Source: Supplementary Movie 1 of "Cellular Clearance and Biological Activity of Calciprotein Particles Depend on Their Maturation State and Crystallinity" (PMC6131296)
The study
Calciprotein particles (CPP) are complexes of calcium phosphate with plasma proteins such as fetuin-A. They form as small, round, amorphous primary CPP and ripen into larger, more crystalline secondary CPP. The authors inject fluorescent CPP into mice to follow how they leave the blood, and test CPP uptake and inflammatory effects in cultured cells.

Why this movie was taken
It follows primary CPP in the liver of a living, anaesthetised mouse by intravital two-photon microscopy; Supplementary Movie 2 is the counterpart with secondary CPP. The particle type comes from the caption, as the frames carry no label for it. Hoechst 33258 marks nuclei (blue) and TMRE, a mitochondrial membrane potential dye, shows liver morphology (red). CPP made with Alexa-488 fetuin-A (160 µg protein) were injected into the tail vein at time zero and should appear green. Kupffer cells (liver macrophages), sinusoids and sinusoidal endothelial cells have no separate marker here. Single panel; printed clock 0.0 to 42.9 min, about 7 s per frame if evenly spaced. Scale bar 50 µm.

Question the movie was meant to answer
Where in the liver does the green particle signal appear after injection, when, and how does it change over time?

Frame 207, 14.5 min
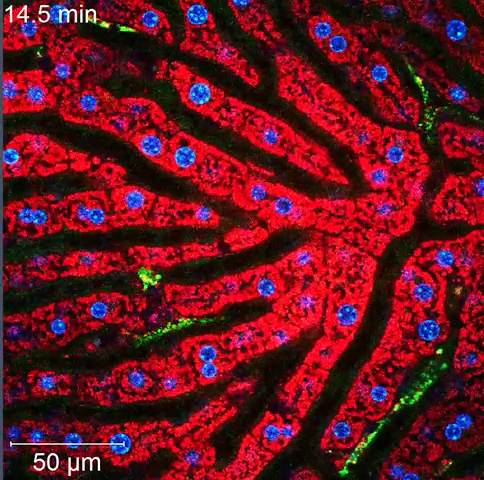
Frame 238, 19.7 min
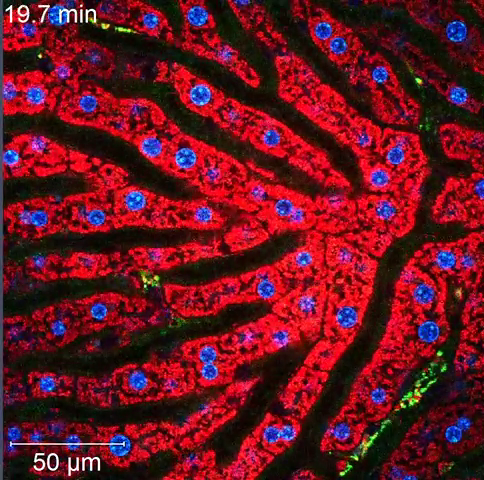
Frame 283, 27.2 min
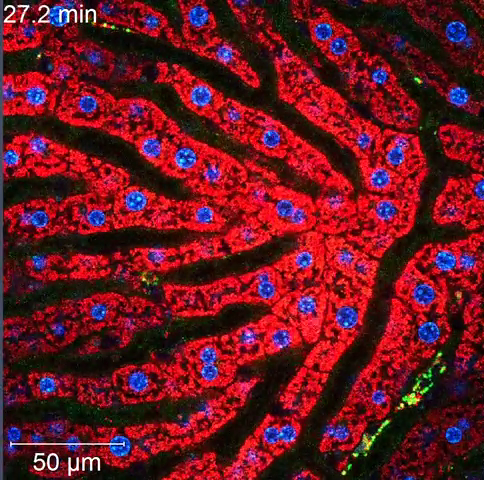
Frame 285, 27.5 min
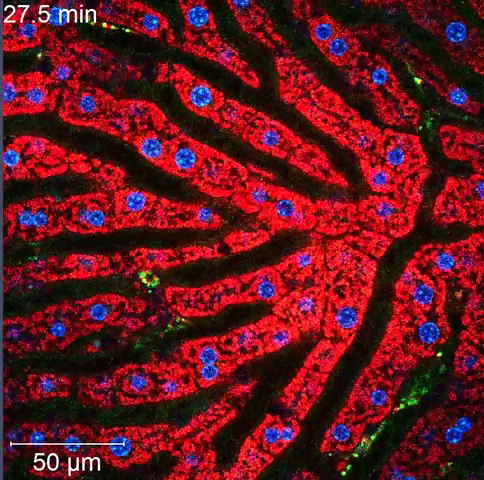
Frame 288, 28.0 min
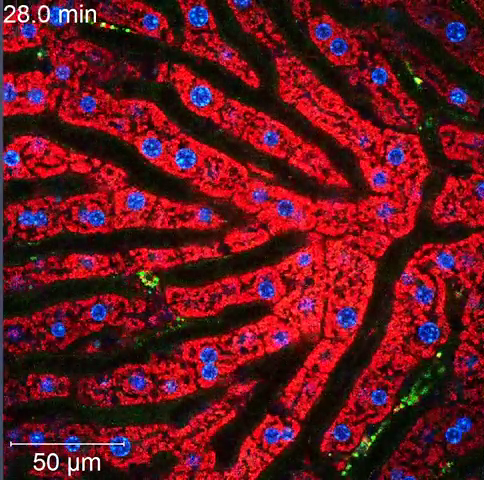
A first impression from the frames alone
Capturing cells have different fates: at similar depth, two have lost much of their cargo while others keep it. The notes put most later losses down to depth. The double hepatocyte nucleus near the small cell is resolved in much the same way at 12.4-14.5 min, 28.5 min, 35.7 min and 41.0 min, so these frames are roughly depth-matched. In them the elongated cell goes from a bright granular band to a few scattered granules, and the three-armed cell is also much reduced. The small cell keeps a bright cluster and the wall cell keeps its beads. Part of the decline is therefore probably real and cell-specific, which uniform bleaching would not produce. Inference: two kinds of capturing cell may be present, one spread and mesh-like that degrades or releases label quickly, and one compact that stores it. In liver generally, endothelium degrades endocytosed protein quickly, so the split could separate endothelium from macrophages without any marker. Local tilt or deformation near the elongated cell could still mimic it.

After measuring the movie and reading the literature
Uneven particle loss in liver cells, focus unresolved
In one living mouse liver, four of six cells or spots that caught injected mineral-protein particles dimmed to about 40% or less over 40 minutes and two stayed bright, but focus drift causes much of the change and a comparison movie shows just as wide a spread, so different cell fates are not shown.

A few bright cells in the liver sinusoids load with calciprotein particles within two minutes. Do they then treat the cargo differently? The movie does not show that they do.

The claim that two named cells lose cargo while two keep it fails for one of the four. At 41 min the summed signal is 17% of early in the elongated cell, 28% in the three-armed cell, 27% in the beaded wall cell and 73% in the small cell; two further objects are at 34% and about 100%. The wall cell's beads stay bright, which misled the eye. The split of four low and two high holds under six variants of mask and bleed correction.

Focus is a large part of the story. The plane drifts until 27.2 min and is corrected at frames 284-287. That step alone roughly doubles the elongated, small and tiny objects and lowers the lower-right one by a quarter.

With late frames matched to frames near 18 min by the surrounding hepatocytes, median retention is elongated 0.59, wall 0.53, lower-right 0.76, small 0.77, three-armed 0.94 and tiny 1.02. The three-armed cell, said to be a loser, now loses less than the small cell. The elongated cell is below the small cell in 84 of 90 matched frames, but only to 0.79 of it, and it is one pair. Their ratio was unmoved by the refocus yet fell from 1.03 to 0.23 over the movie, so a real difference remains possible. The biggest change comes before 19 min, where strict depth matching fails.

The control is decisive for modesty. In Movie 2, with secondary particles that the authors say are not lost, 15 objects retain 0.30-1.20 under the same matching. It is more saturated, but a spread of this size needs no special fate for primary particles.

Endothelium against macrophage is unsupported. The paper plots endothelial signal as dim and rising and Kupffer signal as falling. Its own 10-min sections nevertheless put primary particles mostly in LYVE-1-positive cells, so identity is open.

Seen: diffuse bands become granules in four of six objects, and signal falls unevenly. Inferred: packing into endolysosomes followed by degradation or quenching. Untested: cell type, bleaching and true three-dimensional content. The paper reports the average decline, not the spread. Unequal Kupffer-cell uptake is already known (PMC2410253). What is new here is small: an uneven decline, partly optical, resting on one pair.

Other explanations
1. Depth, tilt and movement as the whole cause of the differences between cells: about 25%. For: refocus doubles three or four cells and lowers one; equal spread in Movie 2; the small cell rounds up into the plane (to about 130% at 6-12 min). Against: the elongated/small ratio was the same on both sides of the refocus (0.25) yet fell from 1.03 at 3.4 min to 0.23 at 41.0 min; elongated below small in 84 of 90 matched frames. But the elongated cell is also the most unstable late (log SD 0.23 against 0.065), so it is unusually position-sensitive.
2. Two cell classes, endothelium fast and macrophage slow: about 5%. For: LYVE-1 co-localisation in sections. Against: dim, rising LSEC curve; grouping fails; spread lower-right cell (34%) keeps at least as much as the compact wall cell (27%).
3. Uniform bleaching as cause of the differences: under 5%; objects scanned together end at 17-103%. It may contribute to the common fall; 3 of 15 Movie 2 objects stay above 100%, but illumination there may differ.
4. Later loading of the small and tiny objects: likely contributor; against its own 8 min peak the small cell falls to about 57%.
5. Display saturation: unlikely here, a real limit in Movie 2 (3-36% of pixels).

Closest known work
Nearest: PMC6131296 (opened, source), same movie, average Kupffer decline. Left as new: only that the decline is uneven between objects and that a refocus changes signal about 2-fold.
PMC2410253 (opened in full): periportal rat Kupffer cells phagocytose 2.2 times more zymosan than perivenous; same theme of unequal Kupffer cells, but uptake and secretion, not cargo loss.
PMC9525399 (opened by passages): two-photon of F4/80-labelled Kupffer cells taking up 100 nm spheres and LPS; uptake, not degradation.
PMC8116800 (opened by passages): same group, calciprotein monomers in kidney, leupeptin to block fetuin-A degradation; not liver-cell fates.
PMC10964407 (opened by passages): phage in LSEC and Kupffer cells reaching lysosomes; no per-cell retention in vivo.
Abstract only: PMC8459394 (KC2 subset, defined by cross-presentation), PMC6175317 (endothelial remnants in Kupffer isolates).

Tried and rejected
My first reading leaned on coarse window matching (elongated 0.36 against small 0.79); frame-by-frame matching shrank it to 0.59 against 0.77 and the depth-matched Movie 2 control showed an equal spread, so the claim was lowered. Brief focus transients near 8.2 and 10.7 min as calibrations: too small. Peak brightness as retention: hides the wall cell's area loss. Movie 2 as a bleaching control: saturated, illumination unknown.

